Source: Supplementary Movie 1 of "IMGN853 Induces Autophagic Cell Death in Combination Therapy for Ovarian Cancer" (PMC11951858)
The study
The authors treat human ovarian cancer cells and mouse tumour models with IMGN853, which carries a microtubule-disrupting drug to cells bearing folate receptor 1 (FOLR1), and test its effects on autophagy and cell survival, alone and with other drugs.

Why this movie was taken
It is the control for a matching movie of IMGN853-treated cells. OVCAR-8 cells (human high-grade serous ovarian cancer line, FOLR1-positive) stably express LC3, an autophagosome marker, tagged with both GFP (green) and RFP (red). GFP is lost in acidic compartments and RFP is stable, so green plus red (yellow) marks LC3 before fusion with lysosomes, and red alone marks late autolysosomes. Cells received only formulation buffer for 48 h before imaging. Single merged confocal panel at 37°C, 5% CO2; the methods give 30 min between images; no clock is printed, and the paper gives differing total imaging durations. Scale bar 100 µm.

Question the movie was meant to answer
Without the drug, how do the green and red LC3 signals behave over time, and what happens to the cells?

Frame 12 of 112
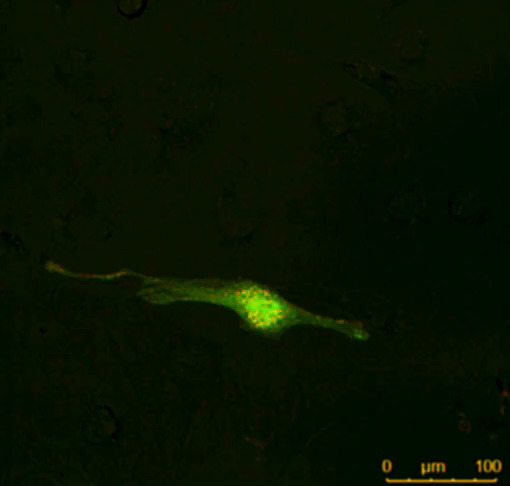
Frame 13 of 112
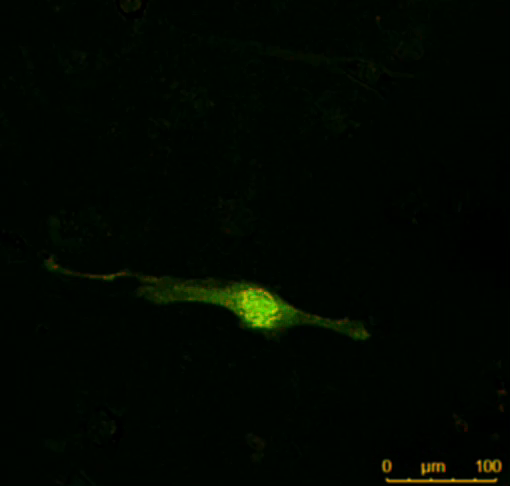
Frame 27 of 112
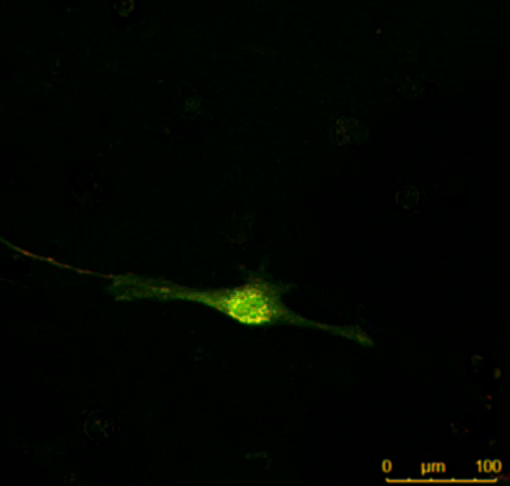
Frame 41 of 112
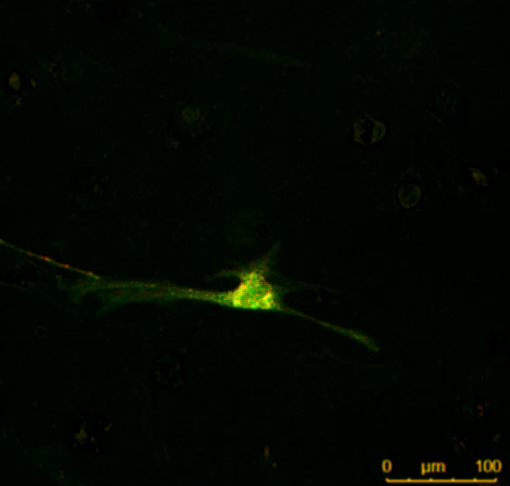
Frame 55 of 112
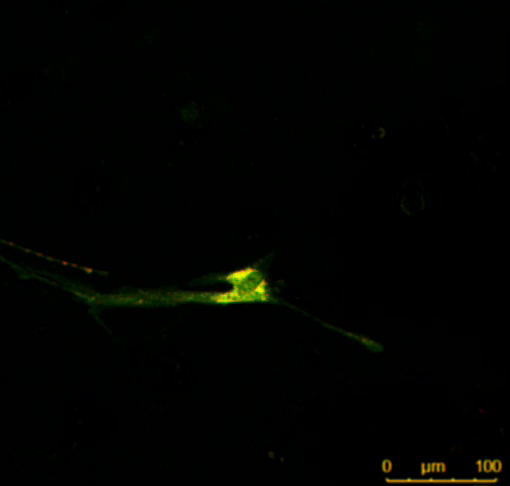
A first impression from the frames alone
Probable nucleus-free fragment persists and moves for nearly two days. Frames: the joining strand fades, a free inner end appears, and the process then extends, withdraws and extends again at that end. Its outer tip had earlier advanced out of view. It keeps RFP-rich puncta and a beaded line remains in its place after the body collapses. Known biology: cells without nuclei can migrate on flat surfaces. Inference: a shed fragment with a working cytoskeleton and acidic compartments, surviving unusually long. An unseen link outside the field remains possible, because both the outer tip and the cell's front leave the view.

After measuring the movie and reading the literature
Severed cell strand stays active beside its cell
In one untreated ovarian cancer cell, a thread about 110 micrometres long comes apart from the cell, withdraws and regrows at one end for over a day, and does not share the cell's later large rise in signal, as expected of a severed piece without a nucleus.

This rests on one thread from one cell. No DNA, membrane or cytoskeletal label exists and photobleaching cannot be done, so the lack of a nucleus and the sealing of the membrane are inferred.

The untreated cell begins with a small, red-speckled island ahead of it, tied to the body by a thin strand. The island stretches into a thread as the strand thins. At frames 14-17 the strand drops to the edge of noise but never below it, and the thread touches the cell again until about frame 44. The first break is therefore probable, not proven.

From frame 45 separation is plain. The inner end is free; by frames 55-70 the zone beyond it is at noise, and at frames 48-60 background lies between thread and cell at every position sampled. That end withdraws and regrows by 35-40 µm, with tested drift at most 2.2 px. An inert fibre would not be expected to do this, although a push from the bulging cell late in the regrowth is not fully excluded.

The first reader feared a link outside the field. The outer tip returns to view at frames 36-37 and 88-93, and in the second period both ends of a 109 µm thread are visible. By then, however, the cell front touches the thread's side. A natural test helps: late in the movie the cell brightens strongly. The shaft of its still-attached right-hand process gains 4.2-fold in green between frames 78-84 and 100-104; the thread's free part, equally wide in the image and measured identically, gains 1.1-fold, with negligible glare. Separate cytoplasm is the simplest inference; a very fine or blocked bridge remains possible. The thread's green does not fall, so no loss of protein supply is seen.

The secure separate period is 33 h at the stated interval, about 28 h on the published figure's time labels, rather than nearly two days. Nor is it unusually long: blebbisomes, the nearest known case I opened (PMC11906356), bleb for at least 72-96 h. They form in the same way, by a stuck part, a membrane tube and severing. Dendritic cells too rupture into motile pieces (PMC7265309). What remains new is the non-blebbing thread shape and its LC3 record.

The source paper does not discuss the thread, although Figure 3E shows it unlabelled; the supplementary pages viewed do not show this experiment. The treated movie has a red-rich body that outlasts the main cell's collapse, but it may be a neighbouring cell. I score this as a well-supported single new case of a known kind.

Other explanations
1. Still joined by an off-field or too-fine membrane bridge: about 10%. For: outer end mostly off-field, residual tether contrast, later side contact. Against: both ends in view at frames 88-93; background valley at frames 48-60; no share in the late signal rise. Test that decides: photobleaching; cannot be run.

2. Process or older piece of another cell: about 7%. For: a nucleated cell to the left cannot be seen. Against: in frame 1 it is an island with both ends in view, tied to this cell; its outer end re-enters with no cell visible behind it.

3. Passive retraction fibre or debris dragged by the cell: about 3%. For: thin and beaded. Against: the inner end regrows 35-40 µm, and the bright spots shift along it. Pushing by the cell bulge near frames 73-85 is not fully excluded for the last part of the regrowth.

4. Imaging artefact: small. Background and contrast vary and the cell saturates late, but drift is small, glare is at most 0.7, and the control strand is measured alike.

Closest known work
Nearest: PMC11906356 (blebbisomes; opened by keyword passages). Same: in a single retraction a part of the cell stays stuck, a membrane nanotube joins it, the tube is severed, and the piece has no definable nucleus, holds organelles, is motile and blebs for at least 72-96 h; cancer and normal cells. Different here: a non-blebbing thread of about 110 µm rather than a blebbing body of about 10 (up to 20) µm, possible re-contact with its parent, and an LC3 reporter.

PMC7265309 (opened by keyword passages). Same: competing protrusions rupture cells into motile pieces ('migratory cytoplasts'). Different: dendritic cells in branched or gel settings after nocodazole or Lfc loss.

PMC7500557 (abstract only): nucleus may be dispensable for polarity and 1D/2D migration; cells enucleated by procedure. PMC11473597 (abstract only): migrasomes, small vesicles on retraction fibres.

Left as new: only the thread shape without blebbing, and its LC3 record, in one event.

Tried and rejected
Summed-signal tracking of the inner end failed when the cell bulged beside it; replaced by ridge contrast, unreliable after frame 105. The first outer-tip detector caught the cell front after frame 88; ridge profiles and images used instead. My earlier comparison of thread with cell front (10 times) and saturating tail tip was unmatched; replaced by the matched-width strand test, which also removed my suggestion that glare explains the thread's rise. Clean break at frames 14-17: not shown. Puncta speeds not scored at 30 min sampling. A second red-rich strand on the cell's lower edge, frames 64-100, cannot be separated from the cell, so it is not counted. Literature searches for cytokineplasts, keratocyte fragments and engineered cytoplasts gave no closer match.

